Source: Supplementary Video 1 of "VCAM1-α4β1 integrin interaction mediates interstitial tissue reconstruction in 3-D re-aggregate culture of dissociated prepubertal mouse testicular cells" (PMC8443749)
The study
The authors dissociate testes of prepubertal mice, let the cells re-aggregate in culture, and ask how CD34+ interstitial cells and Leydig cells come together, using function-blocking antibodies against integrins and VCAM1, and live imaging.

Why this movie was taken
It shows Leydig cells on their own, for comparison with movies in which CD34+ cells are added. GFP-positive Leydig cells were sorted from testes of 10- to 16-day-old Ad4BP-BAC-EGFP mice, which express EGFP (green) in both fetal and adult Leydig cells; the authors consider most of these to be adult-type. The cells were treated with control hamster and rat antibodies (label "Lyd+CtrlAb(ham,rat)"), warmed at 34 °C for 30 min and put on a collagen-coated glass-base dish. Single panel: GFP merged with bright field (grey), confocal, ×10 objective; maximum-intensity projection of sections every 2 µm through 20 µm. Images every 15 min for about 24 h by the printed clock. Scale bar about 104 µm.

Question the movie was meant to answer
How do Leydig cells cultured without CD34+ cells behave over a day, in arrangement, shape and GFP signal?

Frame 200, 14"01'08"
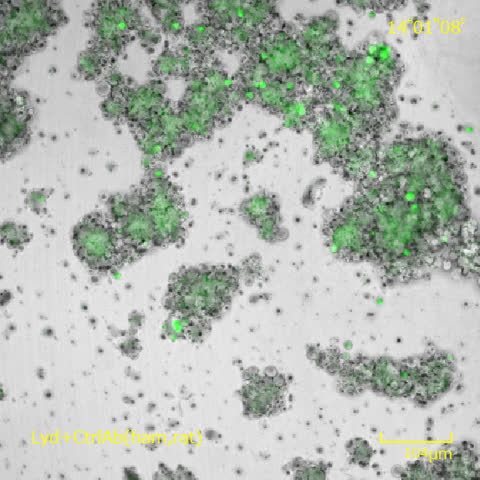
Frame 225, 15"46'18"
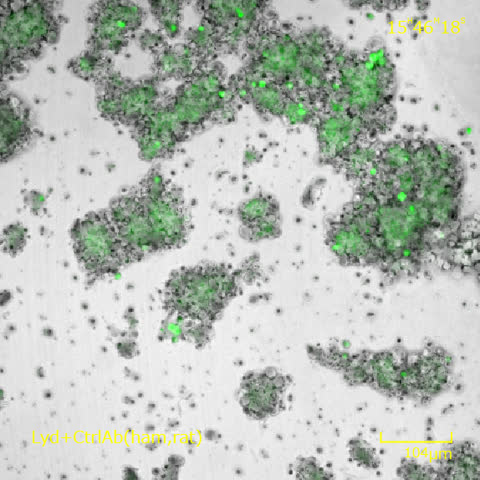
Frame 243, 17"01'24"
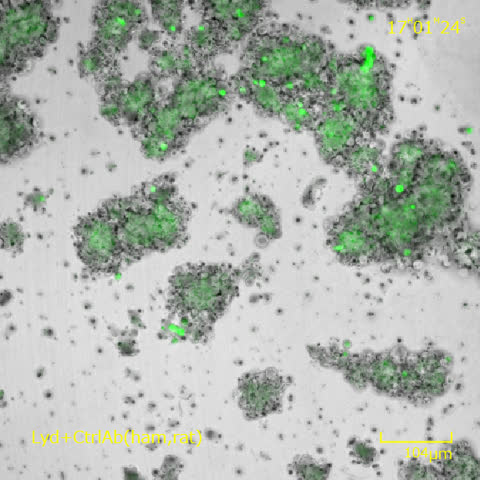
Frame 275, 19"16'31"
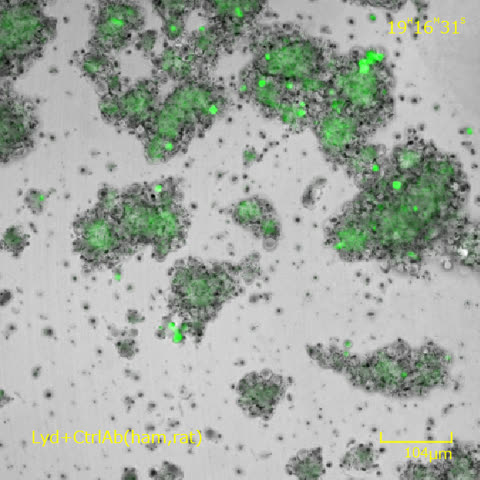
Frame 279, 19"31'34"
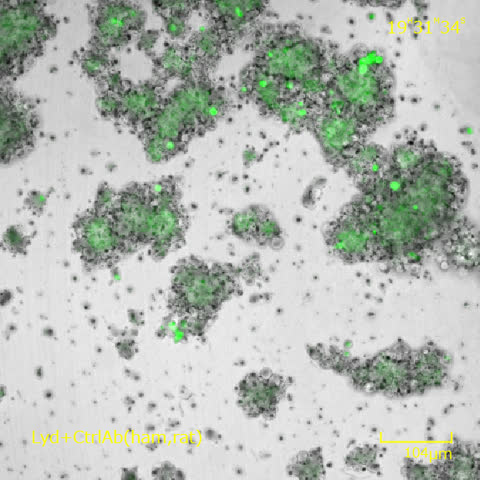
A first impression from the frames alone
Dim cells fill the seams between neighbouring cores, not only the outer rims. Seen: late in the movie the right-hand lobe holds about three smooth GFP-positive cores around a paler, GFP-dim middle with scattered very bright single cells. In projection this middle is surrounded by cells rather than facing open collagen. The oblong island also keeps a dim seam between two cores. Inference: if dimming were only a matter of exposure at the free edge, enclosed seams should stay bright. Dim seams fit cells being excluded from several cohesive cores, with the left-over cells trapped between them, and would also help explain why cores stay distinct. Seams could instead be thin clefts open to medium above the dish.

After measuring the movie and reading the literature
Dim cell seams separate neighbouring glowing Leydig-cell cores
In one film of Leydig cells cultured alone, two of four measured gaps between neighbouring green cores hold cells that hardly glow, but the film cannot show whether those cells were pushed there or lost their glow in place.

What decides the reader's interpretation could not be tested. Following seam cells back in time failed its own control on bright cells, and the movie has no death marker, membrane dye or deep stack. Whether dim cells were excluded from the cores, or bright cells lost GFP where they lay, stays open.

The observation itself holds. Leydig cells cultured alone draw into several green cores, and in 2 of 4 core pairs measured, in one field, the seam is clearly dim. In the right-hand lobe it runs between the upper-left core and the lower core: green 5 against 50-68, about 51 µm from the nearest visible edge and farther in than the bright lower core. In the oblong island it is 11 against 39-51. Bright field is far darker than bare dish in both, and cells are visible. The other two pairs count against a general rule: green cells bridge the two upper cores, and the right-lobe seam is weak. Seams are also a small part of the dim tissue; 6.5% of it lies deeper than 20 px. The lobe's seam begins long before frame 198.

Visible edge distance alone therefore does not set GFP level in these two places. Yet a 20 µm projection cannot exclude a cleft open above a floor of cells, so exposure is not refuted.

Evidence on cause points both ways. Streaks of green move away from the opening lobe seam, which fits withdrawal into cores. But it opened mostly while the lobe was losing green, 565k to 410k, which fits fading. In the oblong island the seam deepened while total green was nearly level, but the scatter of that total is larger than the signal such a seam would hold, so it cannot decide.

The other movies suggest a plain geometry: where two dim-shelled aggregates touch, their shells make a dim seam. Of three selected cases it closed in Video 2 (seam/core 0.13 to 0.95), filled in Video 4 and stayed in Video 5 (0.22 to 0.24); the oblong island stays near 0.25. Those movies contain CD34+ cells and are single slices, so they are not replicates.

The paper reports rounding and loss of GFP, read as dying. Figure 4A3-A4 shows cores and seams without comment. Supplement 2 was not opened. What remains new is small: two filled dim seams in a Leydig-only field. A dim outer layer without added CD34+ cells is worth a control in such experiments, but with one field, an edge already dim at the start and no stain for leftover CD34+ cells, it does not challenge the paper. I rate this a new case of a known kind.

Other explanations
Causes of the dimness, which can combine; rough odds of being the main cause:
1. Local GFP loss, dying or leaky cells (about 45%). For: whole-field green 14.9→6.5 while cores stay bright; the authors read GFP loss as dying. Against: no death marker; streaks suggest some movement.
2. Dim cells excluded or trapped by cohesive cores (about 25%). For: separate contracting cores, streaks; 15% of deep pixels are already dim at frame 3, so a dim population may pre-exist. Against: tracking failed, so no cell was seen to move into a seam; A-B keeps green cells in its middle.
3. Clefts open to medium above or below (about 20%). For: the 20 µm projection hides height; the A-C seam is paler than the cores. Against: no bare-dish pixels. A cell floor under an open cleft is not excluded, so 'edge exposure' is not refuted either.
4. Optical effect of thickness, projection or scattering (about 10%). For: thicker cores give higher maxima. Against: a more than tenfold difference inside one lobe; dim seams also in single-slice movies.
5. Bleaching (<5%): would dim cores too; they held their brightness.

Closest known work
PMC8443749 (source; passages and Fig. 4 opened) is nearest: same movie, GFP loss and rounding, inside/outside sorting when CD34+ cells are added. Not mentioned in what I read: dim seams between cores of Leydig-only aggregates.
PMC13684131 (passages opened): core-or-shell sorting in tumour-fibroblast spheroids; surface tension alone does not predict it. Differs: two known cell types.
PMC8596109 (passages opened): fusing chondrocyte tissues leave an interface lacking cells. Differs: here the seam holds cells.
PMC6364585 and PMC5708723 (search openings only): sorting model; CD34+ cells in testis re-aggregates.
Left as new: a description of 2 filled dim seams in one Leydig-only field.

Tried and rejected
Backward optical flow: failed its control on bright cells (median error about 5-6 px at frames 232-96, true movement about 3 px); its traced values are not used. Green-conservation test in the oblong island: too noisy to detect seam-sized loss. First tissue mask too generous, replaced. Two-cluster measure for A-C gave 0.52 because its box took in core A and bridging cells; not used. First pixel script ran out of memory. The idea that lasting seams are special to Leydig-only culture was weakened by Video 5. A claim that a dim shell arises without CD34+ cells was narrowed: it is one field, not counted island by island, the edge is already dim at frame 3 (5 at the edge, 36 deep), and no stain excludes leftover CD34+ cells.

